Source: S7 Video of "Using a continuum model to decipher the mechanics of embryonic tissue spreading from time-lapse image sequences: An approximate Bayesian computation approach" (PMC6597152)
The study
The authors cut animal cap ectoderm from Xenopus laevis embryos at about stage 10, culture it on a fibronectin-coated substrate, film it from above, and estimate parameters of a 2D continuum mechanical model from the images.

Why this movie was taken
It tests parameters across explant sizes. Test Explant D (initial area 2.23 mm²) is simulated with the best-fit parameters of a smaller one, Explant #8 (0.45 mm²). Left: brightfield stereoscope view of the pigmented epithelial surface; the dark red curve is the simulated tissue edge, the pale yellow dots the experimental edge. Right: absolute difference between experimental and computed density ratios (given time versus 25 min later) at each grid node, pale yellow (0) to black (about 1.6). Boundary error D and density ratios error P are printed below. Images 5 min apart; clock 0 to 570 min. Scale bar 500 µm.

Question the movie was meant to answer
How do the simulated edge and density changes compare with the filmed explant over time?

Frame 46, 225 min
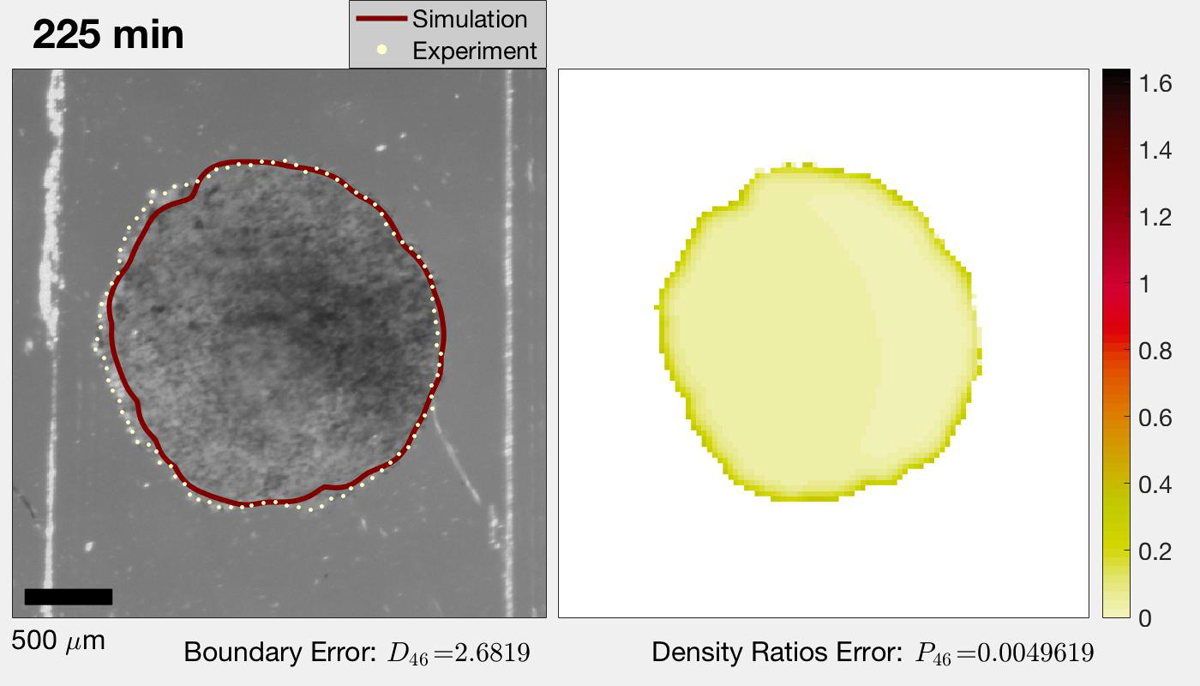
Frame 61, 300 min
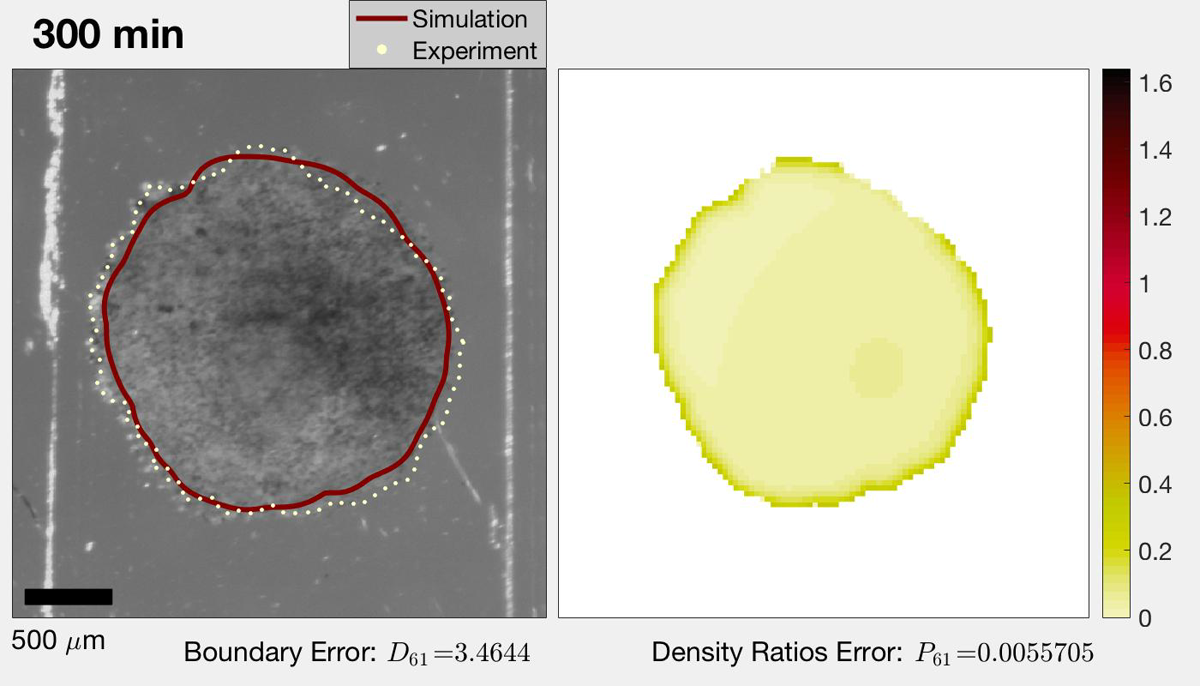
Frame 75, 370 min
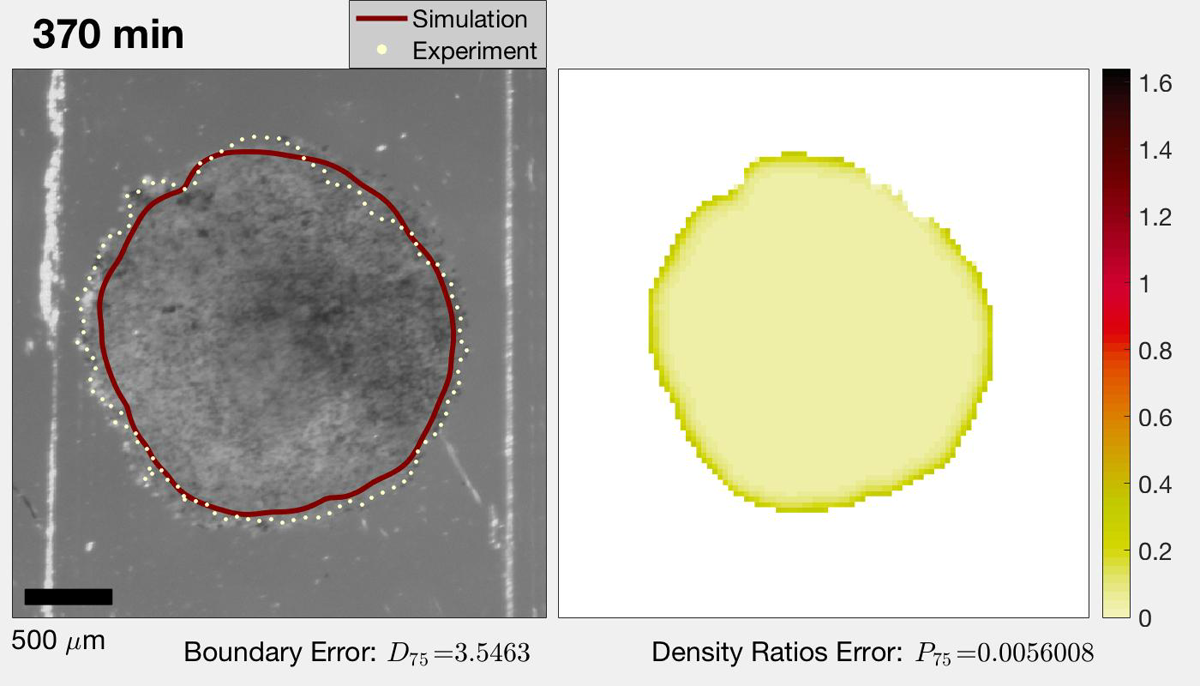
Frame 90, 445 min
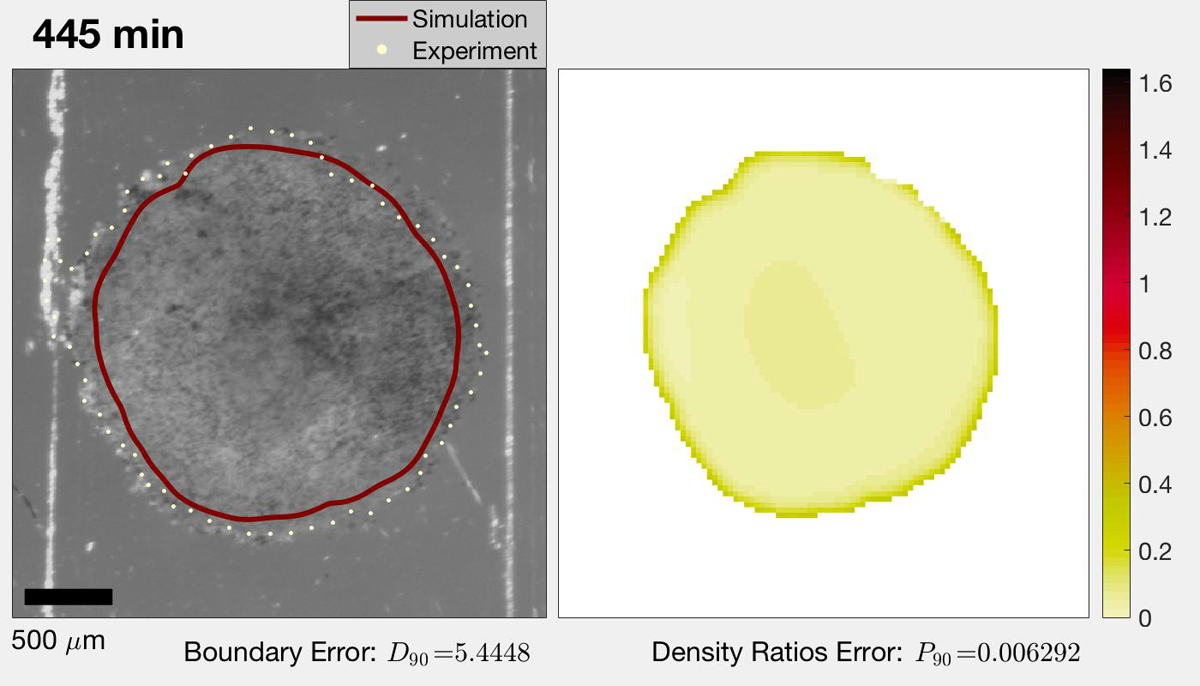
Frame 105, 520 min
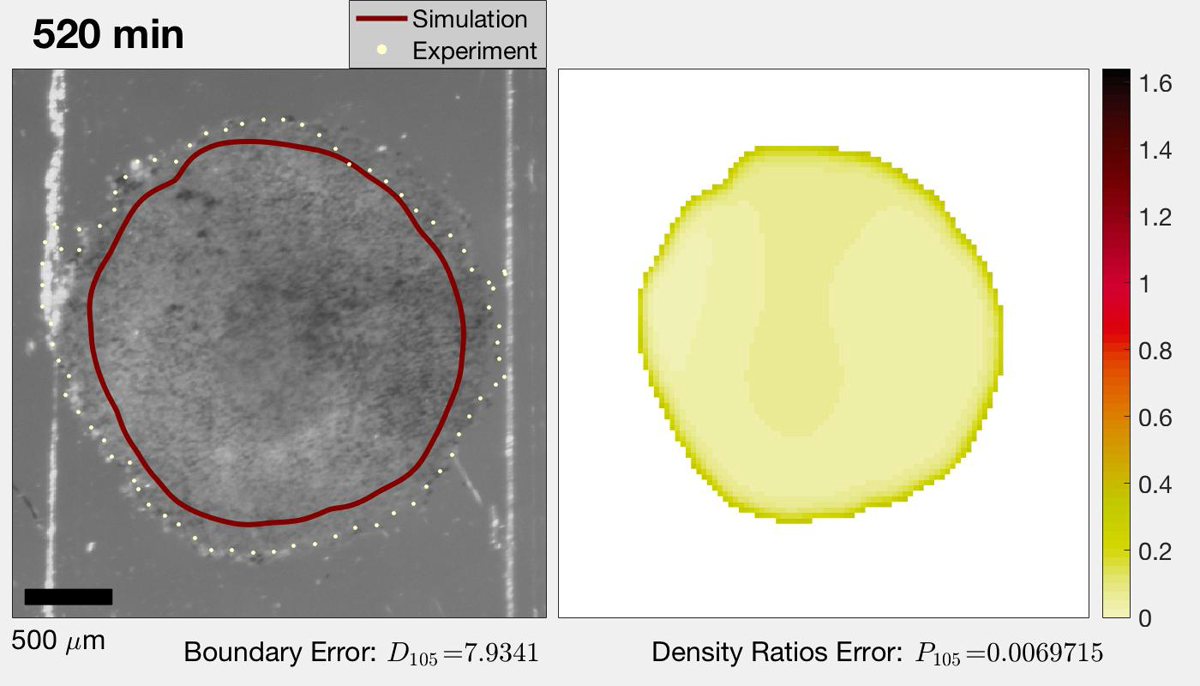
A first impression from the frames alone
Small spots stay almost fixed to the substrate while the pigmented sheet flows past. From about 175 min to the end, one dark spot stays almost where it was, and a second stays level and drifts slightly inward, against the outward flow of the pigment around it. A tiny bright spot nearby is also nearly still at late times. Cells joined into the epithelium should move with it, so a slip plane must lie between these objects and the sheet. They could be deep cells anchored to fibronectin, dying cells lodged underneath, or debris. If they are deep cells, the two layers are shearing past each other, which a single-layer continuum model cannot represent. They would also be useful fixed references for measuring sliding.

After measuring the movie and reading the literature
Dark specks stay behind under a spreading sheet
In one frog skin explant spreading on a dish, nine small dark bodies do not travel outward with the pigmented sheet: six stay within about 15 µm of where they were and three creep 73-87 µm inward, so they are not joined to the layer that moves, though their depth and nature were not seen.

What could not be tested comes first. The movie is a view from above without labels, so it cannot show how deep these spots lie, whether they are alive, or what the deep cells do. The slip plane is an inference.

What is seen is solid in this one explant. Nine dark bodies persist while the pigment streams past. From frame 40 to 108, six of nine stay within 14 µm of their radius, and three (A, B, R) move inward by 73, 76 and 87 µm. For six bodies, including two bright specks, the pigment beside them was measured: it went outward 179-296 µm between frames 25 and 111 while they went 0 to 90 µm inward. Ordinary pigment features tracked in the same way move outward by a median of 75 µm in 165 min, and kymographs show streaks crossing the still tracks. The still spots share the dish drift, so they are not lens or camera dust.

The first reader's 'almost fixed' is therefore right for six of nine dark bodies and wrong for the two most obvious ones. A first went outward, then back; its identity through frames 26-34 is not certain. Dish marks may explain all the still bodies, but not A, B and R.

The likeliest account is cells or fragments from the cut edge that the sheet overran, mixed with marks on the dish. A dish scratch seen through tissue in another explant supports visibility from above. Contrast does not settle depth: C and D darken, but bright 1 fades. A coherent deep layer shearing under the epithelium remains possible but is not shown. Three of four spots first seen near the edge moved inward and none of six deeper dark ones did, but that grouping was made afterwards, and the fourth, bright 1, stayed put.

It does not clearly repeat. Explant C shows no clear case, with noisier texture; Explant 17 has slow candidates whose local flow was not measured; S6 and S8 are the same footage.

The parts of the paper I read do not report it; Fig 4D-G show the explant without comment. The paper says the ectoderm 'does not fracture or shear'; slip past overrun debris would not contradict that. The nearest paper opened, PMC4865533, treats deep and superficial layers as separable but, in the passages read, reports radial intercalation, not bodies left behind. Confocal side views with membrane and death markers would decide.

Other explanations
1. A coherent deep layer stays attached or moves rearward while the epithelium slides. For: the paper places deep cells on fibronectin. Against: only 9 isolated bodies; the deep layer is not imaged; no clear repeat in 2 explants. About 15%.

2. Dish marks only. For: 6 of 9 dark bodies and both bright specks hold the dish frame; C is traceable from frame 1. Against: A, B and R move 73-87 µm relative to the dish. Possible for every still body, excluded for A, B and R if their tracks are continuous.

3. Debris on top of the sheet. For: not excluded by a side view. Against: should be carried outward. About 10%.

4. Camera or lens dust, compression. Against: spots share dish drift. About 2%.

5. Parallax or focus. Against: A moves mostly down, B right, R left and down, while C and D stay. About 3%.

6. Tracking error. Against: kymographs agree and control features move outward. Early R (frames 10-20) and all of T1/T2 were wrong and are dropped. About 3% for the main tracks.

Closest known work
Nearest, opened by passages: PMC4865533 (Szabó 2016). Same: Xenopus deep layer on a dish under a superficial layer, imaged from above, layers treated as separable. Differs: assembled explant; passages read concern radial intercalation, not bodies left behind or moving inward.

PMC3008747 (Lin 2010, opened by passages): enveloping layer runs ahead of deep cells in zebrafish cfl1 morphants; controls move together. Differs: fish, knockdown, margins only.

PMC6597152 (source, opened): same footage, assumes no shear.

PMC3744077: not opened, search listing only.

Left as new: tracked bodies in one explant that stay or move inward while the pigmented sheet passes. Ten searches gave no match; titles and abstracts only.

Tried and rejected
Wide-template tracking of A and B followed surrounding pigment outward late in the movie; it disagrees with the small-window tracks, which the kymographs support. R before frame 30 sits on the edge line, and T1/T2 tracks are unreliable.

Other explants, same detector (29 failed): the loose cut (<25 µm radial, frames 71-107) passes 2 of 21 dark and 4 of 19 bright in Explant C, all near the slow centre, and 6 of 12 dark and 6 of 10 bright in #17, some near the slow upper right and the scratch; one dark body (423,237) moved only 0-3 µm. Local flow was not measured there, so #17 cannot be called negative. C has about twice the texture noise (12.4 vs 6.4). The cut also passes 10 of 24 bright in D, so alone it is not specific. A check is not drift-corrected. Last search refused.

